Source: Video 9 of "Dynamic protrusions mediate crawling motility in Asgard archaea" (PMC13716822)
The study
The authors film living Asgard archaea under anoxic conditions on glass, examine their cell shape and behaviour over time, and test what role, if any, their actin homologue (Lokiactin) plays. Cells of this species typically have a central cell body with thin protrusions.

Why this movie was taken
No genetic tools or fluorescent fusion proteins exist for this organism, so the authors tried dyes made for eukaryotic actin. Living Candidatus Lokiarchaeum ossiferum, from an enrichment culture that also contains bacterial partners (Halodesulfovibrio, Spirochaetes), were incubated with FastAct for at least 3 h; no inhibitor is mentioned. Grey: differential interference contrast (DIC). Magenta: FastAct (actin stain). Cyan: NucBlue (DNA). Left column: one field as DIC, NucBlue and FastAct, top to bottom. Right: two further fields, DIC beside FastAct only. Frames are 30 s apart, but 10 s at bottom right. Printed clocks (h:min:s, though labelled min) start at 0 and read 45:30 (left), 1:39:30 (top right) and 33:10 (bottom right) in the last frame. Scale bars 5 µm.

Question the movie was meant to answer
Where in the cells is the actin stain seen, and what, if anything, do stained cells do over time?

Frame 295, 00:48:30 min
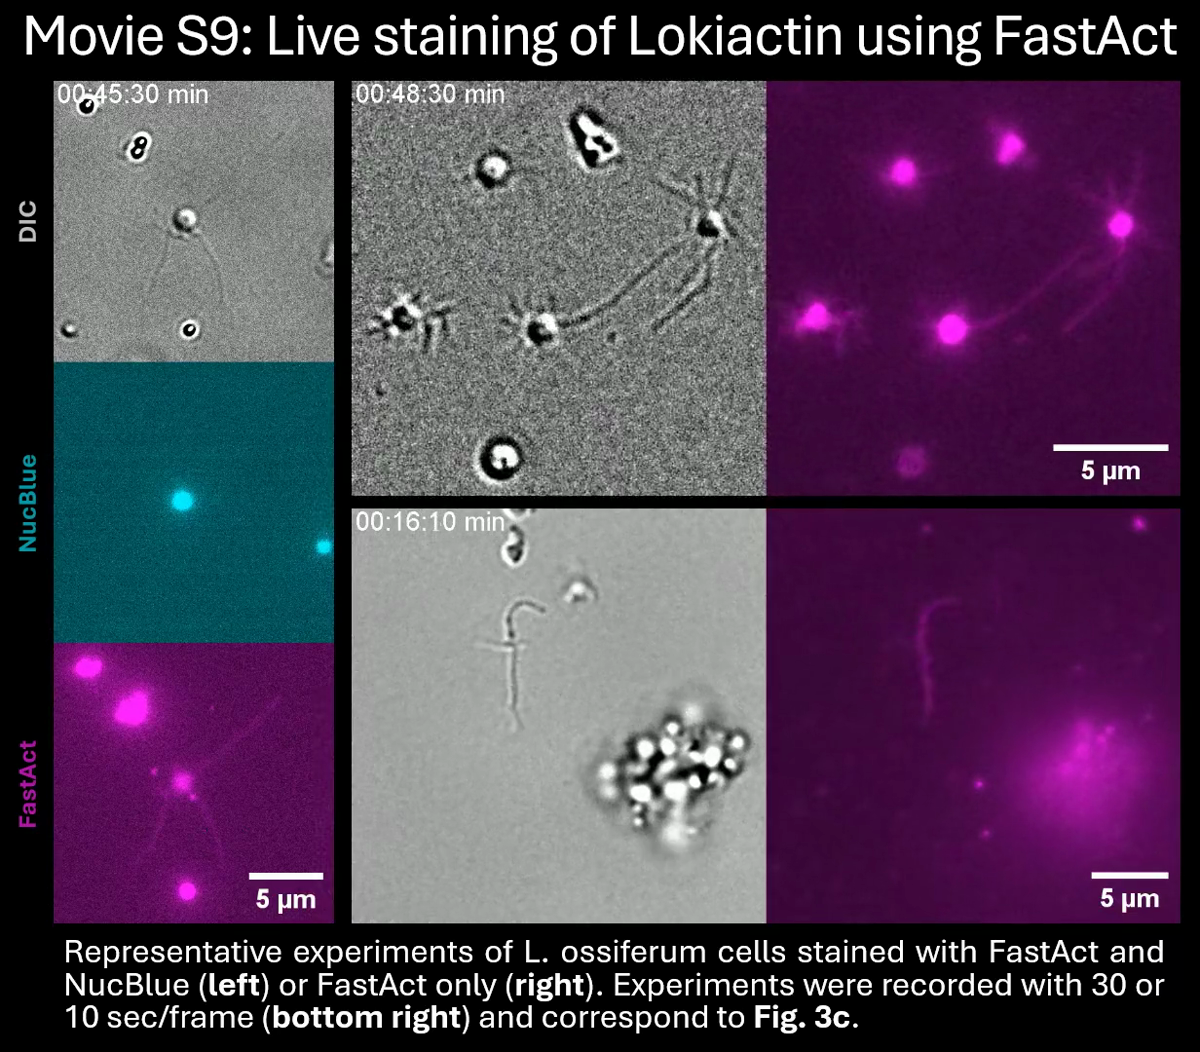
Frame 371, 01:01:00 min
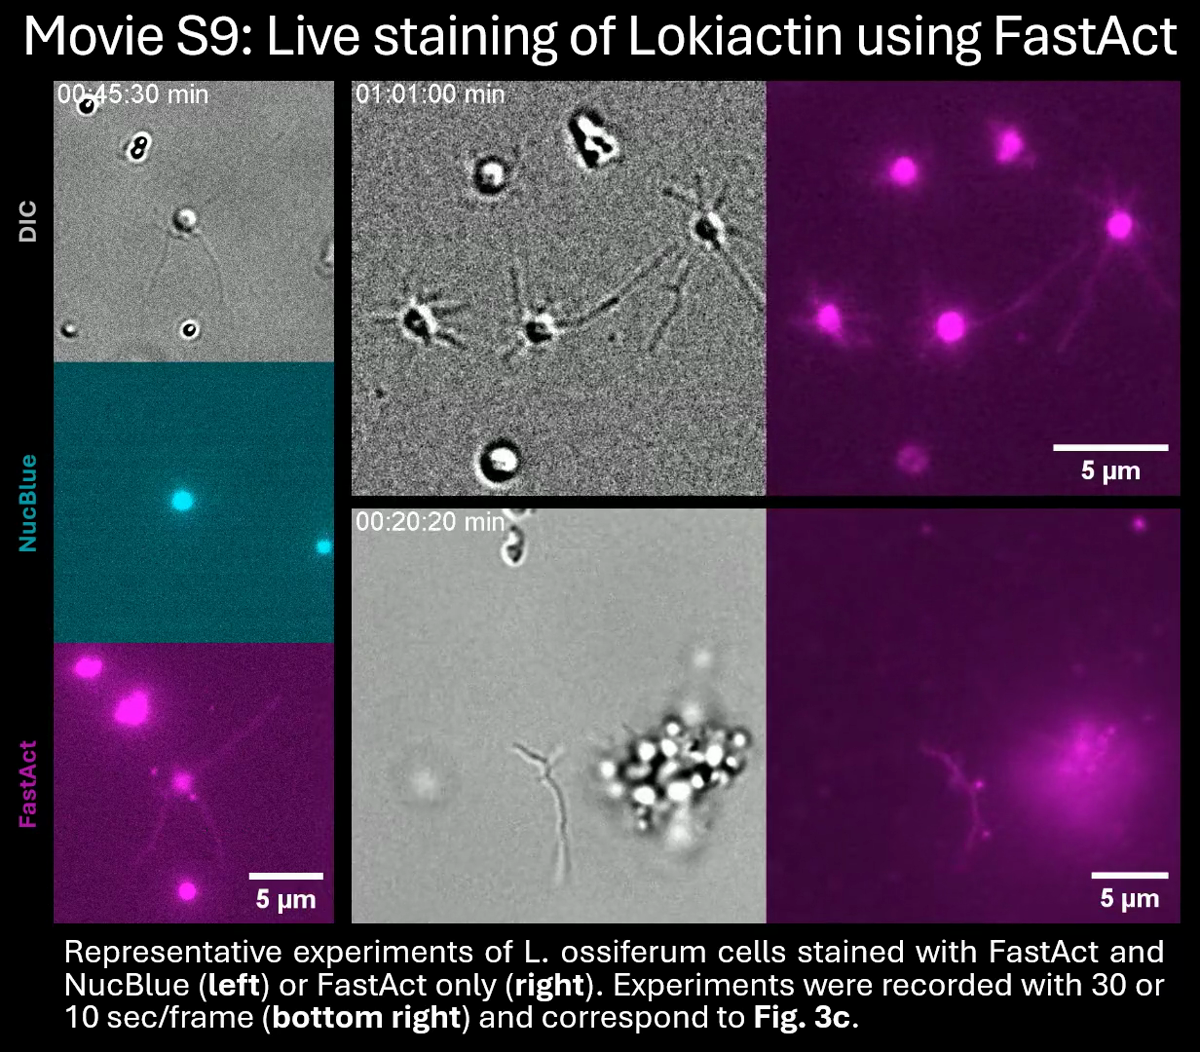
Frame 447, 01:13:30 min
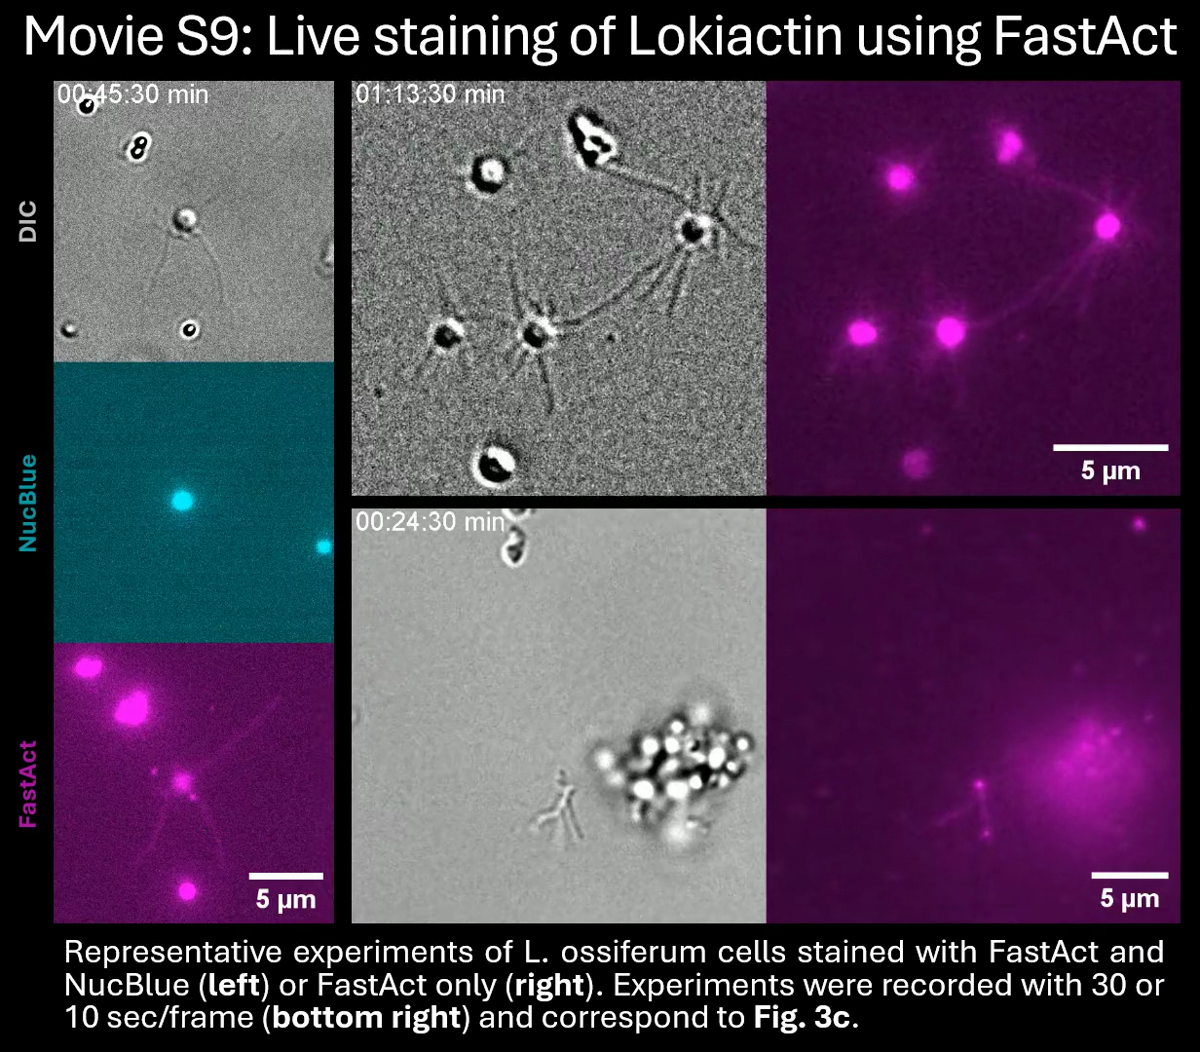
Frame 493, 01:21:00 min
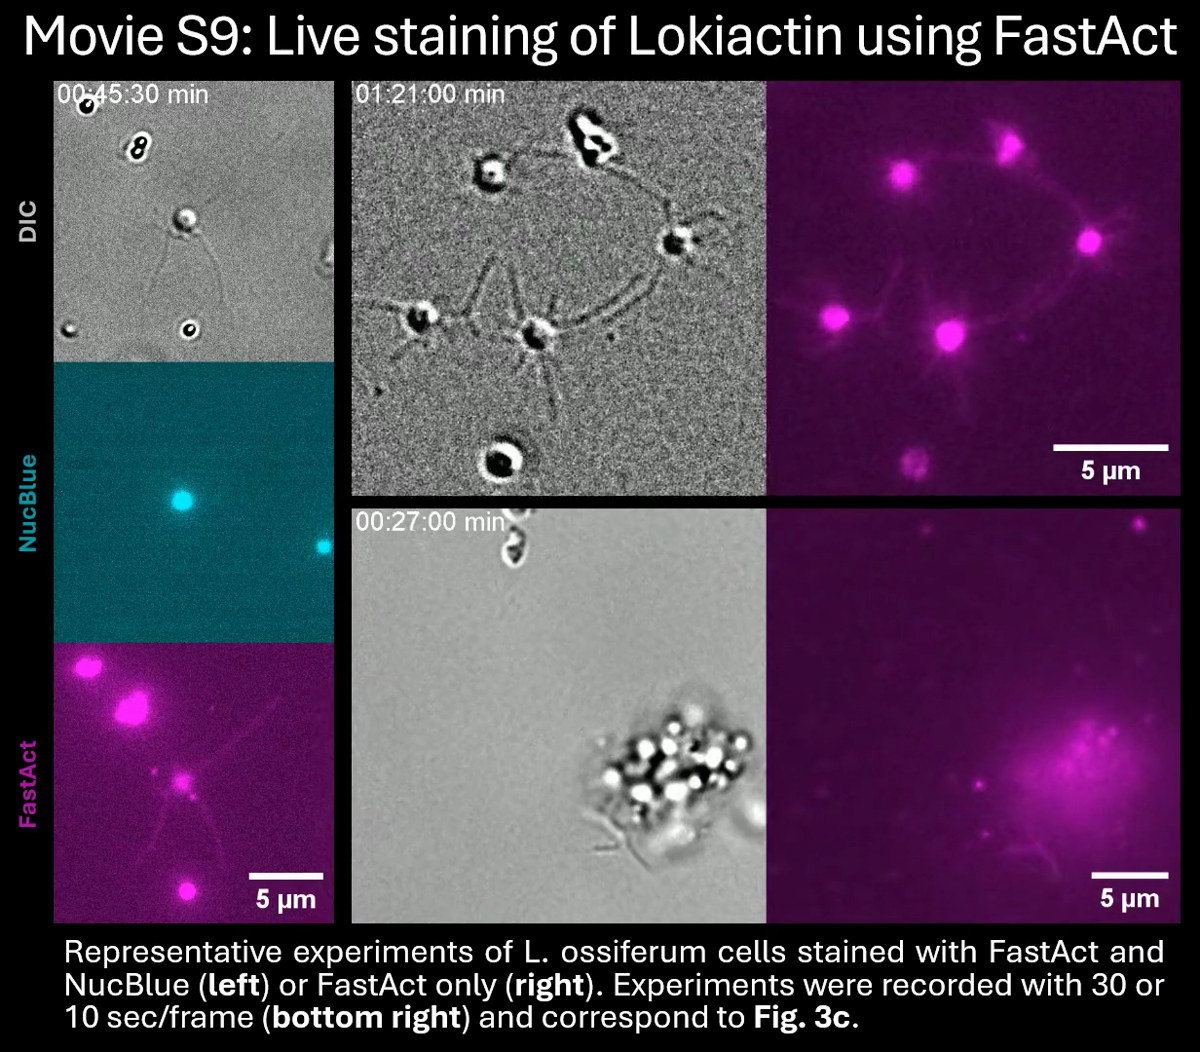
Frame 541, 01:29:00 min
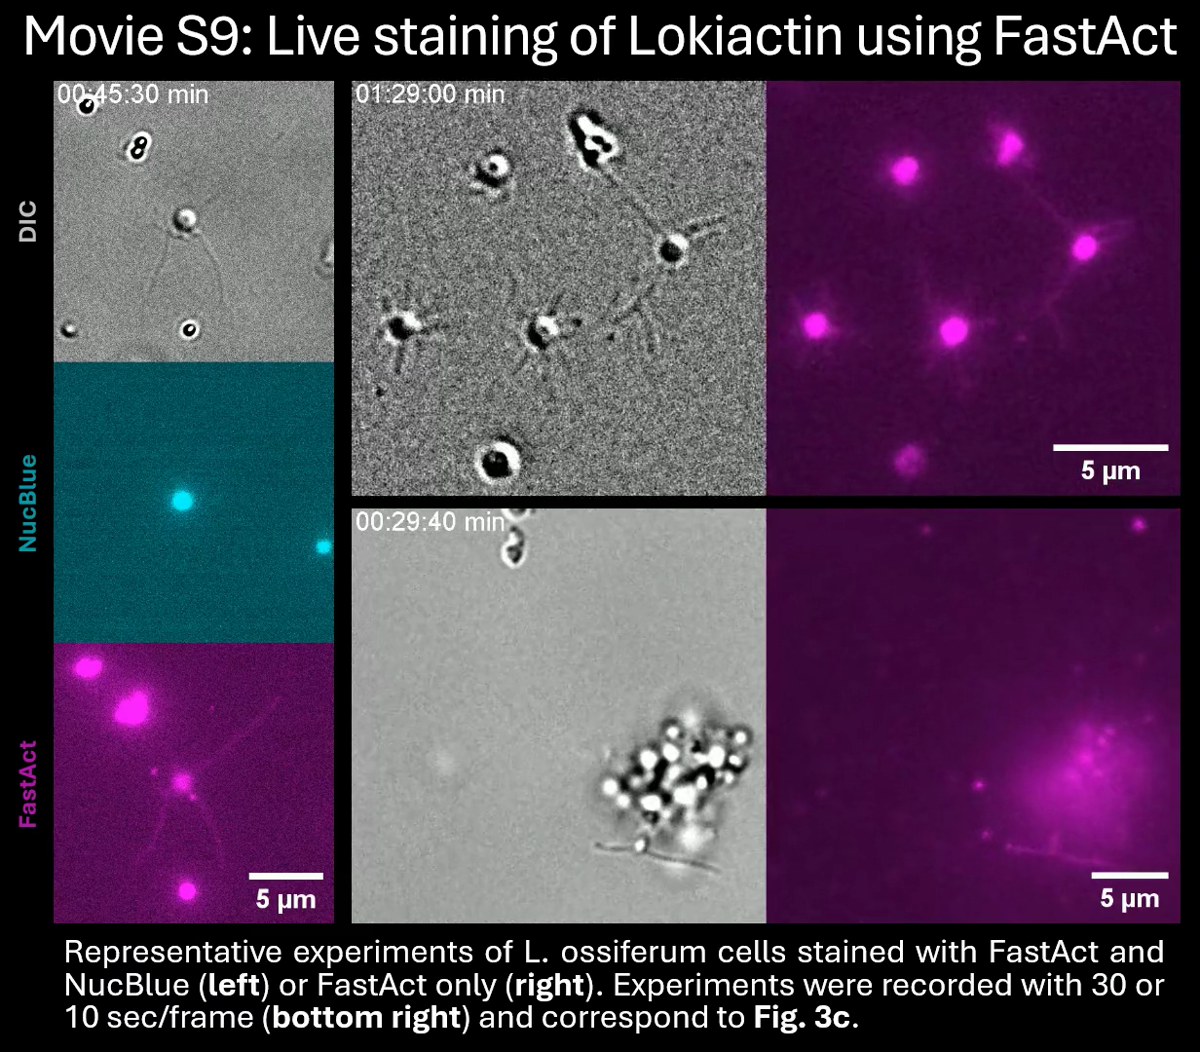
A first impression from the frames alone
A cell exchanges one anchor for another, then its body moves. Seen: the farthest-right cell gains a FastAct-positive strand reaching the refractile clump (clear by about 1:05). It keeps its outward arm until about 1:06:30 and loses it by 1:07. Its body then moves inward, mostly after 1:09, while the neighbour hardly moves. This attach, release, translocate order is what arm-based crawling, or release of a tethered body under arm tension, would produce. Inference: arms act as load-bearing tethers whose turnover sets body position. It is a single sequence, and arm release with passive recoil gives the same path. It matters because directed repositioning by arms would be a new behaviour for an Asgard archaeon.

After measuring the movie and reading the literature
Cell creeps toward its old tether, not new
One Lokiarchaeum cell grew an arm to a clump, dropped another arm and about three minutes later crept toward the neighbour it was already linked to, but arm losses across the field do not predict which way cells move, and arm-driven crawling is already the source paper's main result.

Living Lokiarchaeum cells hold a round body on glass with thin arms. The first reader saw the rightmost stained cell gain an arm to a bright clump, lose its outward arm and then move, and read an exchange of anchors.

The direct test came out against that reading. Across three cells, arm losses picked by detectors that do find this event were followed by movement away from the lost arm in 28 of 54, 21 of 40, 29 of 60, 28 of 56 and 29 of 61 cases, which is chance; a stricter detector that missed it gave 17 of 33. Arm changes did not predict later direction either. The losses were scored automatically, so a weak effect could be hidden.

The pieces of the single event are real. The arm to the clump grows in DIC and FastAct and is complete near 1:05; the outward arm is present at 1:06:30 and missing at 1:07:00. The body shifts 0.21 µm away from the lost arm, more than in the preceding quiet spell but only at the 93rd percentile of the whole movie, and it starts slightly before the loss is seen.

The main movement starts at 1:10:30, lasts half an hour at about 0.08 µm/min, and points 2-13° from the neighbour but 68-80° from the clump. Neighbour distance falls from 8.9 to 6.1 µm; clump distance stays at 5.1-6.1 µm. The clump strand is left behind and kinks. The field did not drift: a free particle moved 0.04 µm, and both channels agree.

The strand toward the neighbour first grew from the neighbour, and a spot on it hardly moved while the body advanced. The cell may have crept along it or along its own arm beside it; the images do not separate these. Tension and cause are untested.

The behaviour in general is the source paper's claim: bodies follow attached arms, sometimes after a rear arm detaches, with arms likened to adhesive springs, alignment measured in 19 cells, and migration stopped by Swinholide A. In Video 6, one cell jumps roughly 5 µm by eye in about 8 s after a rear arm lets go. Reviewers raised the springs and the cell contacts in this movie; the authors call contacts rare. The figures could not be viewed.

Verdict: the order of events is seen once, anchor exchange is not supported, and arm-driven crawling is already reported. The neighbour's arm as a track is a lead from one event.

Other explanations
1. New anchor pulls the body (the exchange reading): about 5%. For: strand present and brightening before movement. Against: clump distance hardly changes, path 68-80° off, strand lengthens and kinks.

2. Passive recoil accounts for the whole movement: about 3%. For: 0.21 µm early shift. Against: movement is delayed, slow and in another direction; shift is within the whole-movie 95% range; losses give chance direction. One other loss in the same cell, at 37.5 min, was followed by a 0.48 µm shift away, above its null, so recoil may happen occasionally.

3. Gliding along the neighbour's arm, or along the cell's own parallel arm, with arm loss coincidental: about 35% as the whole account; it overlaps with the best explanation. For: lower strand first grows from the neighbour; a spot on it moves only about 0.15 µm while the body advances; directions at chance. Against: two parallel lines from 74 min, ownership unresolved.

4. Drift, focus, splicing make the movement: under 2%. Free particle moves 0.04 µm, clump fixed, DIC and FastAct steps agree. Arm lifting out of focus cannot be told from detachment.

5. Dye or light damage causes arm loss: not testable here; FastAct slows arm growth and lowers adherent numbers.

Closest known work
PMC13716822 (source; opened, read in part): the only paper opened and the nearest. Same: rear arm detaches, body follows attached arms, same species. Different here: stained cell, slow, delayed, along a strand shared with a neighbour. Left as new: only the possible use of a neighbour's arm as a track.

Seen in search listings only, not opened: PMC11178785 (Sulfolobus twitching by pilus retraction), PMC4263163 (pilus slingshot in bacteria), PMC2910478 (filopodia in eukaryotic migration), PMC9834061 (first L. ossiferum culture).

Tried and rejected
Arm-loss test in 3 cells: the first detector found 33 losses, 17 away, but missed the target event, so it was repeated with five settings that all find it: again chance. The losses are automatic and were not checked one by one; some are arms swinging, and settings share events. Lag correlation: none predictive after the step; the zero-lag values (-0.27, -0.20) are what fixed arms seen from a moving centre would give and are not used. Neighbour-line kymograph could not separate the two arms. The Video 6 phase-contrast tracker lost the cell, so that jump is by eye. First Video 6 DIC crop missed the cell, redone. Swinholide movie: 2 s frames, about 5 min, unstained; by eye body positions change little at any dose, so it cannot test steps taken over tens of minutes.

